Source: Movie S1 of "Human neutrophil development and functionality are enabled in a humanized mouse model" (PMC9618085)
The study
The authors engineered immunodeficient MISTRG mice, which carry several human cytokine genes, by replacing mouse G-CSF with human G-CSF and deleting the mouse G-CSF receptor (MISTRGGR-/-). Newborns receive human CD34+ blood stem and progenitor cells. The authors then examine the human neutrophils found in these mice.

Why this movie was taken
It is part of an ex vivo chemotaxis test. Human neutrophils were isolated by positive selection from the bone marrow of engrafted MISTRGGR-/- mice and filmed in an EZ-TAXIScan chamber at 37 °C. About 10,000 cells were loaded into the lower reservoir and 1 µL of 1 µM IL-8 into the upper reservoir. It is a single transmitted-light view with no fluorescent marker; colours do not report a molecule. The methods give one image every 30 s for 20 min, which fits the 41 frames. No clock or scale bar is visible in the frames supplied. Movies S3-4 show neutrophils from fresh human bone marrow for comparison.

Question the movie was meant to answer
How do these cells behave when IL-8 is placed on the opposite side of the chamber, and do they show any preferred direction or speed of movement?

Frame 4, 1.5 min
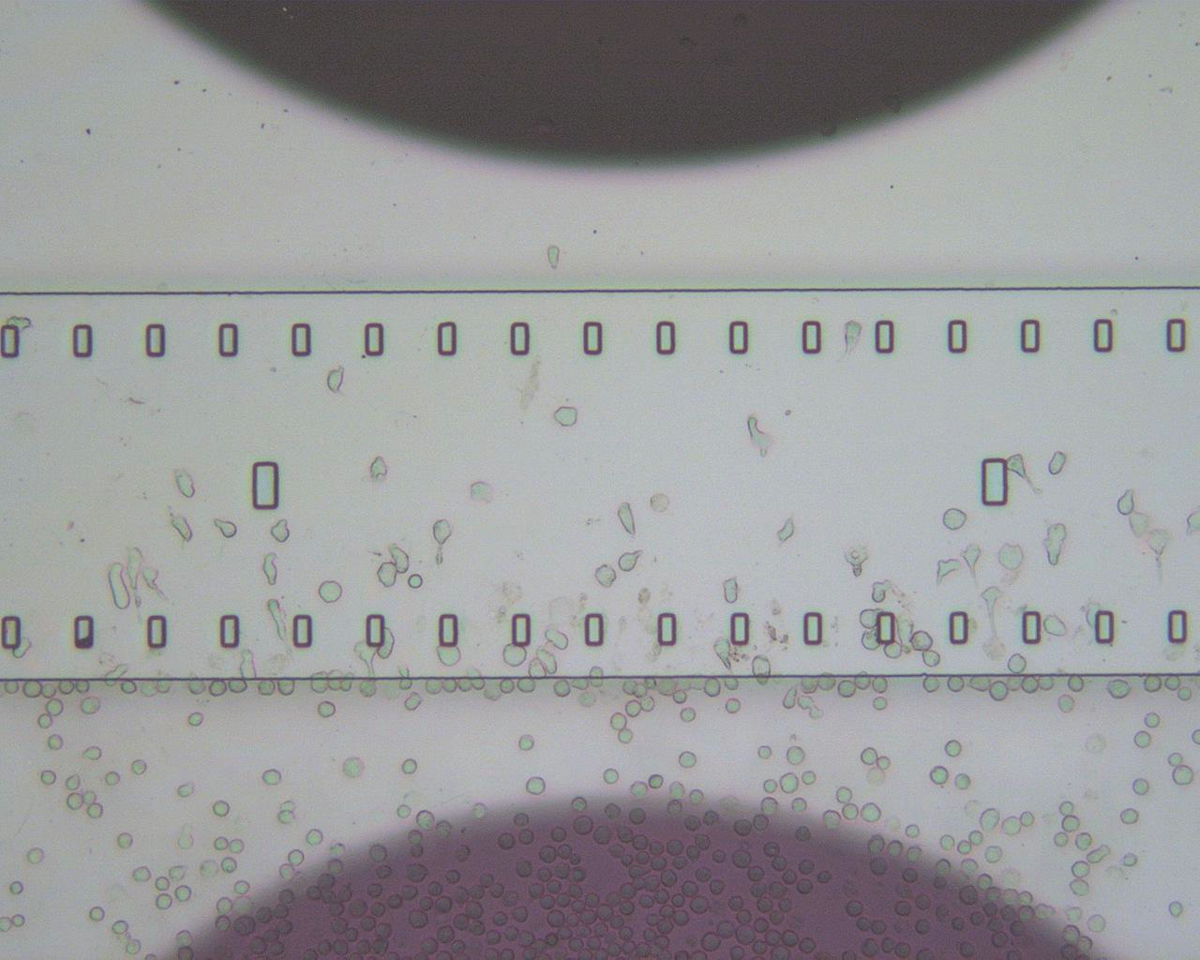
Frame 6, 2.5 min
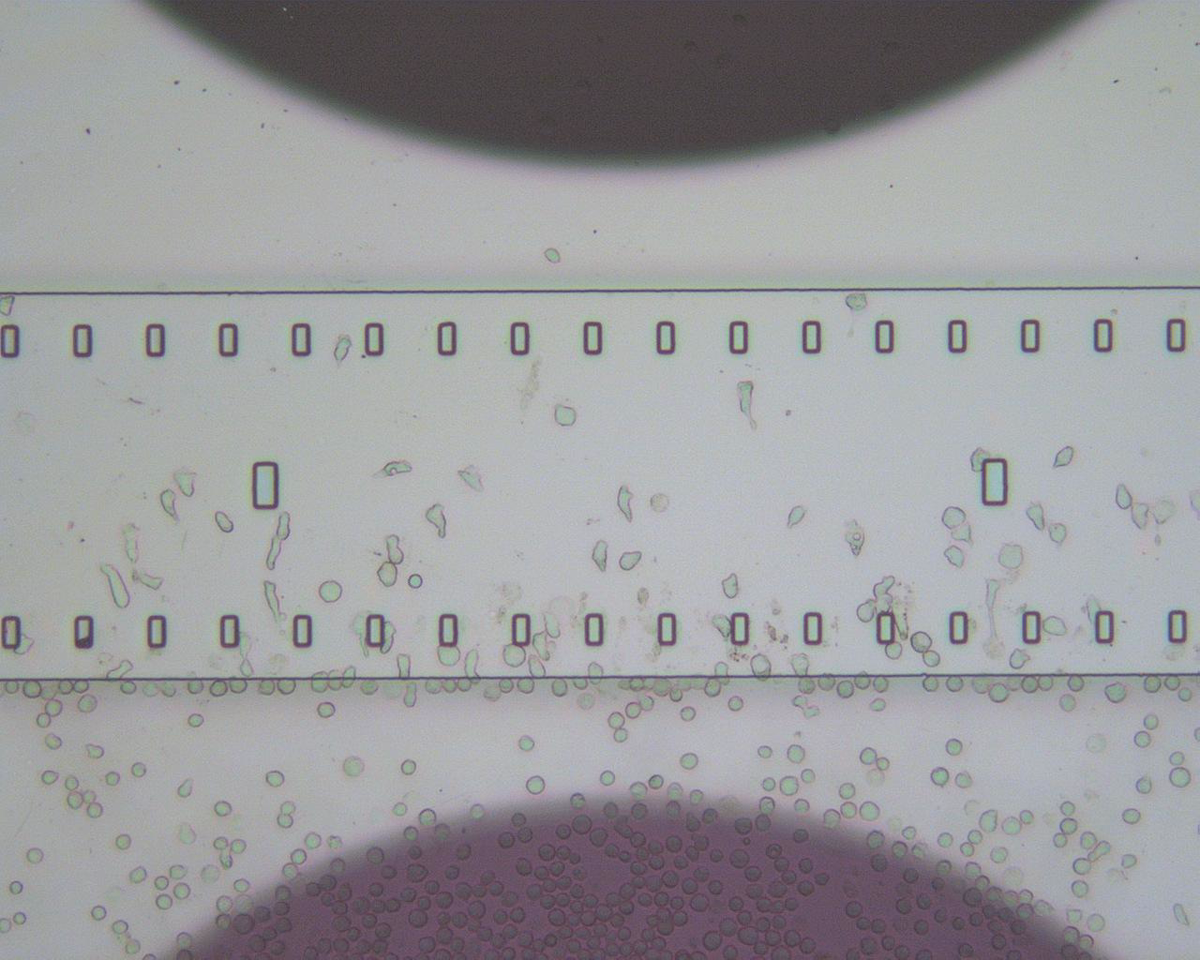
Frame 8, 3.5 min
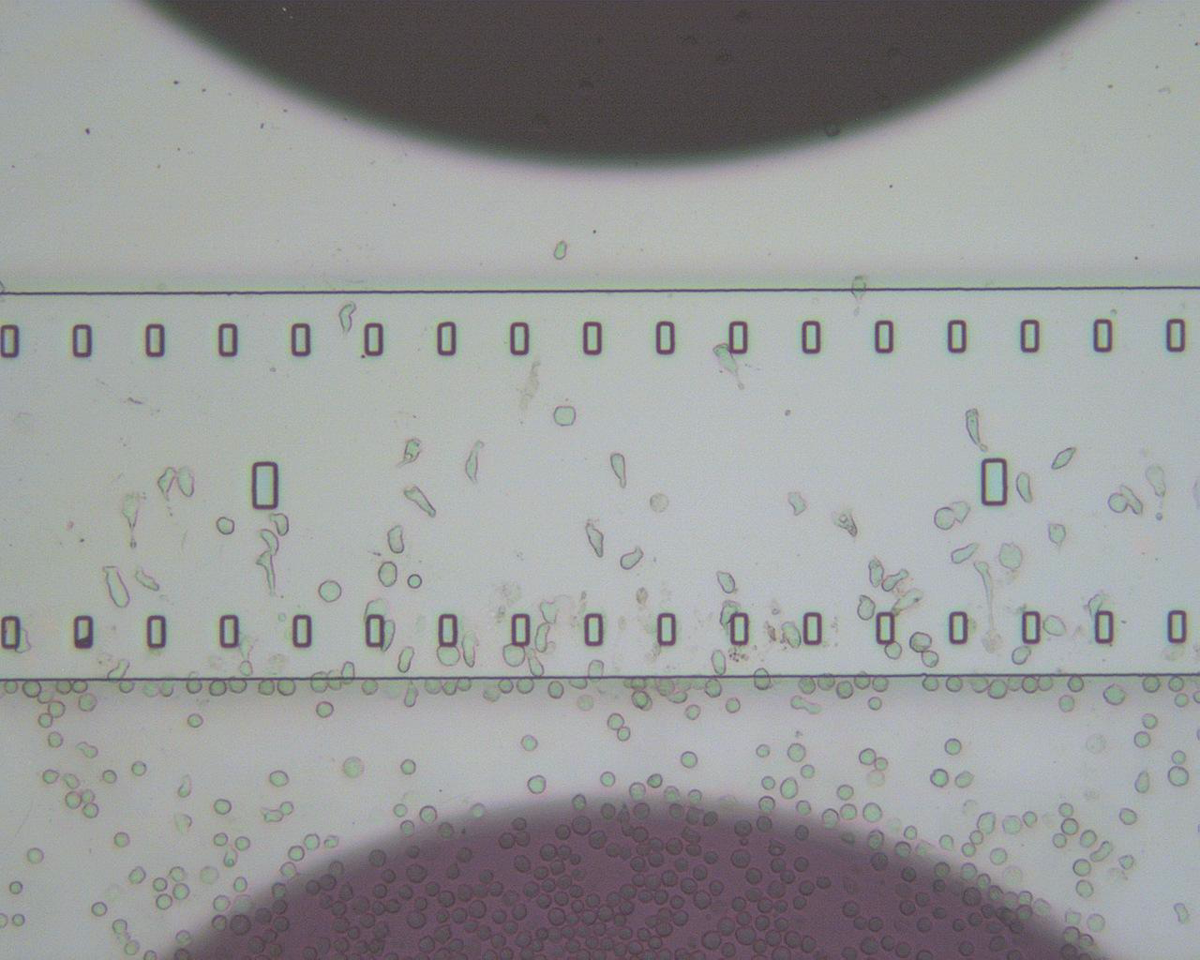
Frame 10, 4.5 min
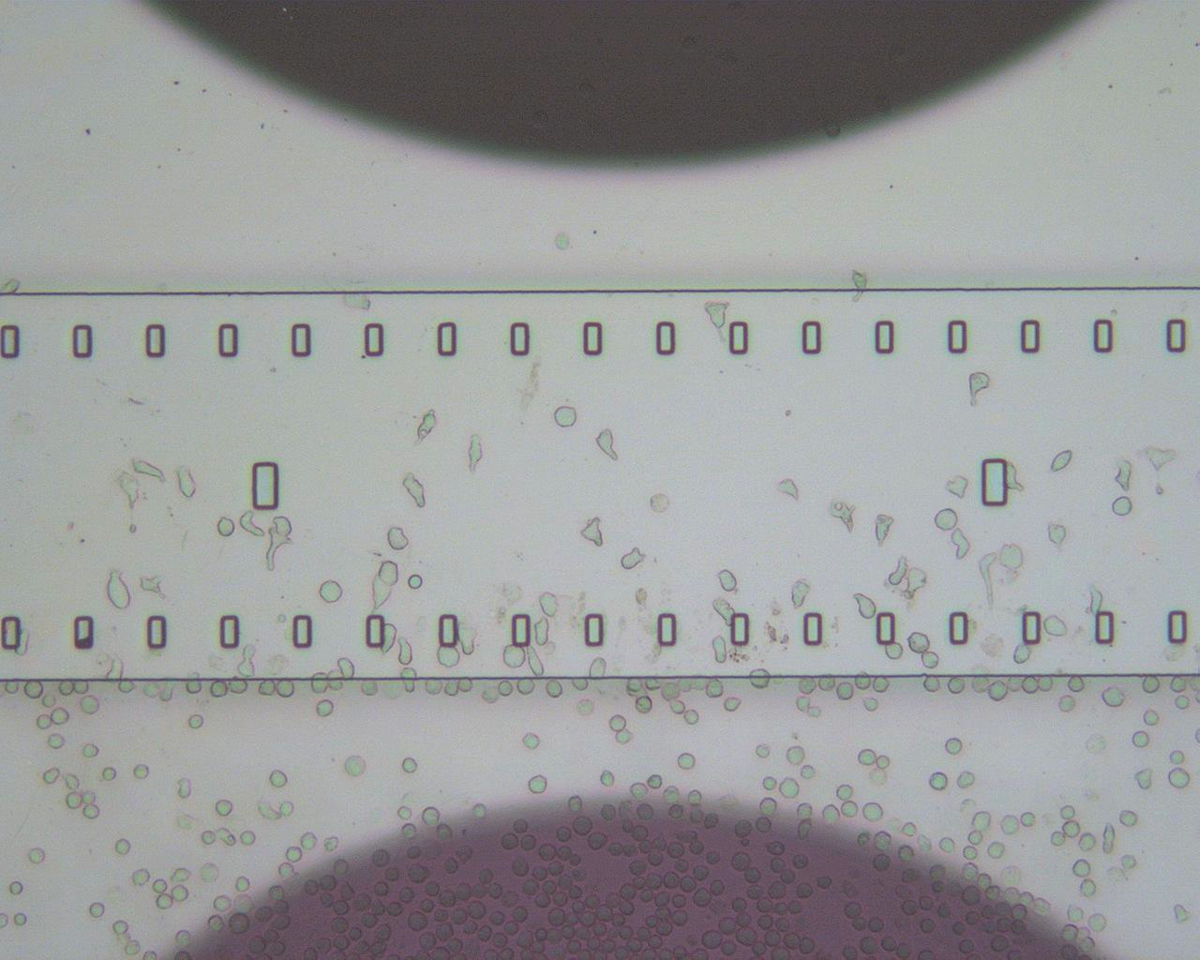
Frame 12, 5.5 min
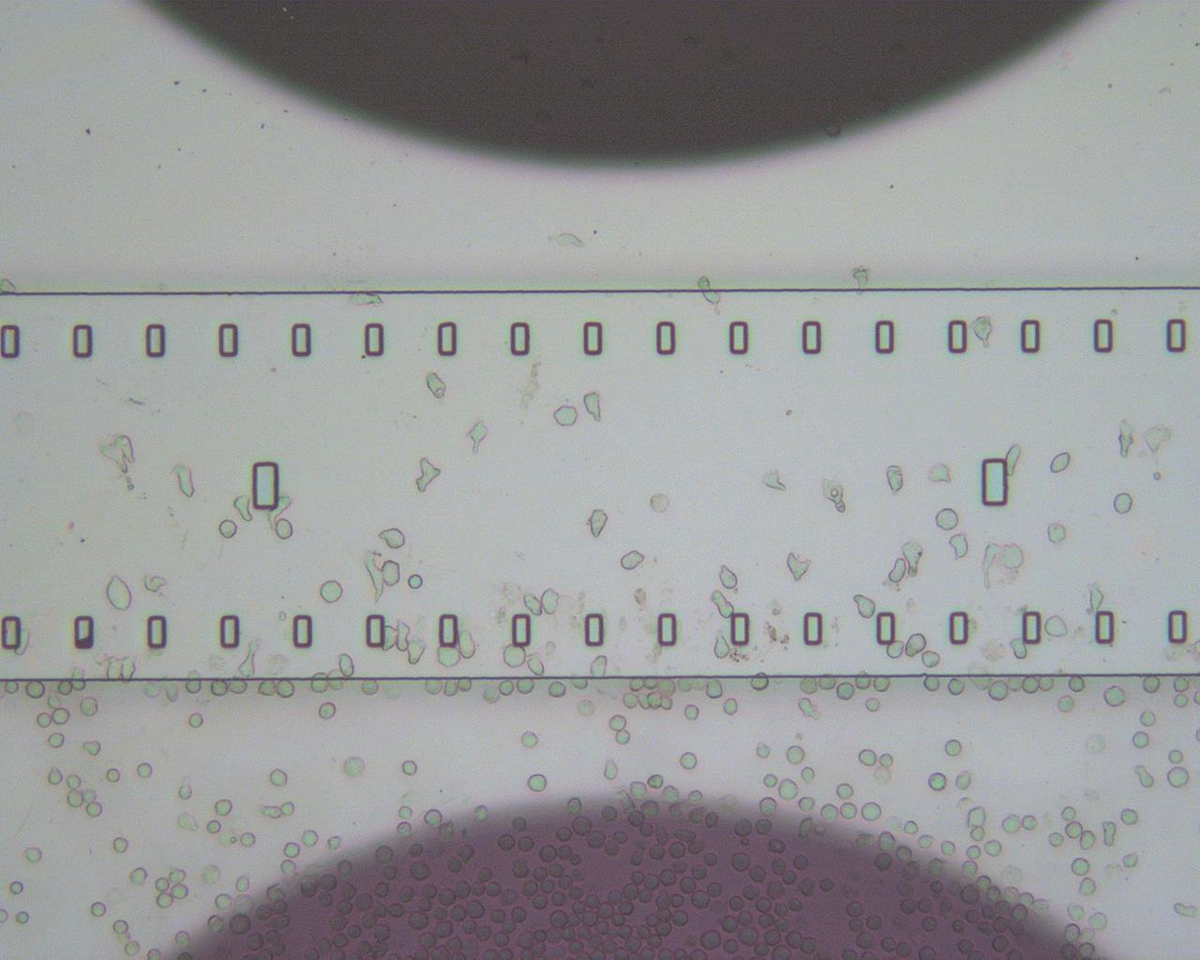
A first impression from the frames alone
Several 'unresponsive' round cells are former crawlers that rounded up at about 6-8 min and then stayed locked in place. The notes treat persistently round terrace cells mainly as immature or unresponsive. Traced backward, several look irregular or elongated and shift position in the first 4-6 min. They then become smooth and round within about 1-2 min and hold the same spots to 20 min. Examples are the isolated cell left of the centre posts, the cell above a loading-side post, and one of a pair below the right mid-terrace post. Leading cells were still crawling nearby, so general loss of IL-8 is not a sufficient explanation. Inference: a switch-like arrest, such as receptor desensitisation, a stop signal, energy failure or early death, reached at different times by different cells. A count of round cells at the end would therefore overstate the fraction that never responded.

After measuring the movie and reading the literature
Some moving neutrophils round up and stop mid-journey
At least 9 of the round, still neutrophils left in this chemotaxis film had earlier been misshapen, though only 3 of those had crawled far, and similar stopping occurs in normal human bone marrow cells; why they stop is untested.

The first reader proposed that some round, still terrace cells were once active. I registered the movie and followed cells through filmstrips. The shape change is real: 3 of 3 named cells were misshapen, rounded after frames 13-15, and then stayed within 2 um. In all, 9 S1 cells show it with segmentation support, against about 4 round throughout. Automatic tracking gave 15 rounded, 3 always round and 9 non-round, with contact errors.

"Former crawlers" is too strong. Only 5 of 9 had been more than 10 um away and 3 of 9 more than 30 um; two of the named cells moved about 4 and 6 um. The three far travellers rounded at about 10-16 min, not 6-8. The warning that a final count of round cells overstates never-responders stands.

The cause is untested: these films carry no IL-8, calcium, receptor or viability signal and no buffer control. What is seen is that the moving fraction falls in 4 of 4 films, two of them donor marrow, and entry onto the terrace nearly ceases. In S1, motion is lost first near the loading side, and moving cells stop more often there (17/44 windows low, 3/104 high). This suggests a weakening response in cells of unequal sensitivity, my best guess at about 40%.

Several measurements go against it. The low-side excess is not found in S2-S4. The chance that a moving cell stops rises late in S2 and S4 but not in S1 or S3, so departure of good movers and failing entry may explain much of the fall. Rounding time does not follow height. Late S3 movers remain fast and directed, so the cue was not lost there. Cell-intrinsic desensitisation therefore remains close behind, at about 30%, though a simple high-dose form does not predict S1's pattern. Continued outline changes argue weakly against death.

Rounding after polarisation repeats in S2 and donor S3 by eye and tracking, with one slight automatic case in S4. The S2 file plays its 41 frames twice.

The paper plots mean speed and directionality (Fig. 3E) and tracks, many of which end mid-terrace for humanised-mouse cells (Fig. S3e); passages read do not discuss stopping. Neutrophil arrest by receptor desensitisation is known, and one possibly closer paper could not be opened. This is a modest finding, mainly useful for how such assays are counted.

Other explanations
1. Cell-intrinsic stop such as CXCR1/2 desensitisation, different times per cell (about 30%). For: asynchronous, few restarts, late directed movers in S1 and S3, no late rise of stopping in S1 or S3. Against: in S1 stops are commonest far from IL-8, opposite to a simple high-dose effect; S2-S4 do not settle it.
2. Weakly responsive cells that polarise briefly and never travel (about 15%). For: 4 of 9 S1 cells moved under 10 um. Against: 3 of 9 travelled 39-89 um. Always-round cells (about 4) are a separate real minority.
3. Death or energy failure (about 10%). Against: no lysis seen, some cells still change outline. No viability dye.
4. Contact or adhesion to surface (about 5%). Several low cells touch posts or neighbours; isolated (630,561) and (452,415) also stop.
5. Identity swap or drift: rejected for the named cells in filmstrips, including every frame f1-20 for two of them.

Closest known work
Nearest opened: PMC9038224 (passages), review of GRK2-controlled desensitisation of CXCR2 and LTB4R1 that stops mouse neutrophils in swarms, and TRPM2/FPR1 arrest in attractant gradients. Same: neutrophils stopping in an attractant field. Left as new: only the description that human neutrophils, humanised-mouse or donor, round and stay put mid-terrace in an IL-8 EZ-TAXIScan run; mechanism not shown to be the same.
PMC9703078 (passages): Grk2-deficient mouse neutrophils go twice as far and keep migrating where attractant is high.
PMC9630475 (passages): human neutrophils to IL-8 in EZ-TAXIScan, 60 min films; stalled, oscillating and reversing cells in tapered channels. Differs: infection and uropod defect.
PMC8653704 (passages): reviews reverse migration in IL-8; cites arrest under confinement and gradient-induced desensitisation.
PMC3882058 (passages): same device, gradient called stable; inhibitor-treated cells lose polarity.
PMC3786699 (not openable): Keenan et al., gradient-induced neutrophil desensitisation; by title possibly closer than any paper read.

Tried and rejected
Identity swap (rejected for named cells). Arrest confined to 6-8 min (rejected). Arrest specific to mouse-grown cells (rejected by S3). Per-cell arrest wave with height (no correlation). General low-side stopping (S1 only). Late rise of stopping among movers (S2 and S4 only). Late loss of direction as proof of gradient collapse: S2 falls to 0.23 (8 steps), S4 to 0.52 (25 steps) without one reversing cell, S1 to 0.51 (19), but S3 rises to 0.88. Rounding time against path length: S2 only (rho 0.78, n=12), expected if later-stopping cells travel longer. The trace at (897,571) jumps to a neighbour and was left out of the 9. An earlier draft gave 16/44 and 4/123 for S1 stops; the correct sums are 17/44 low and 3/104 high.

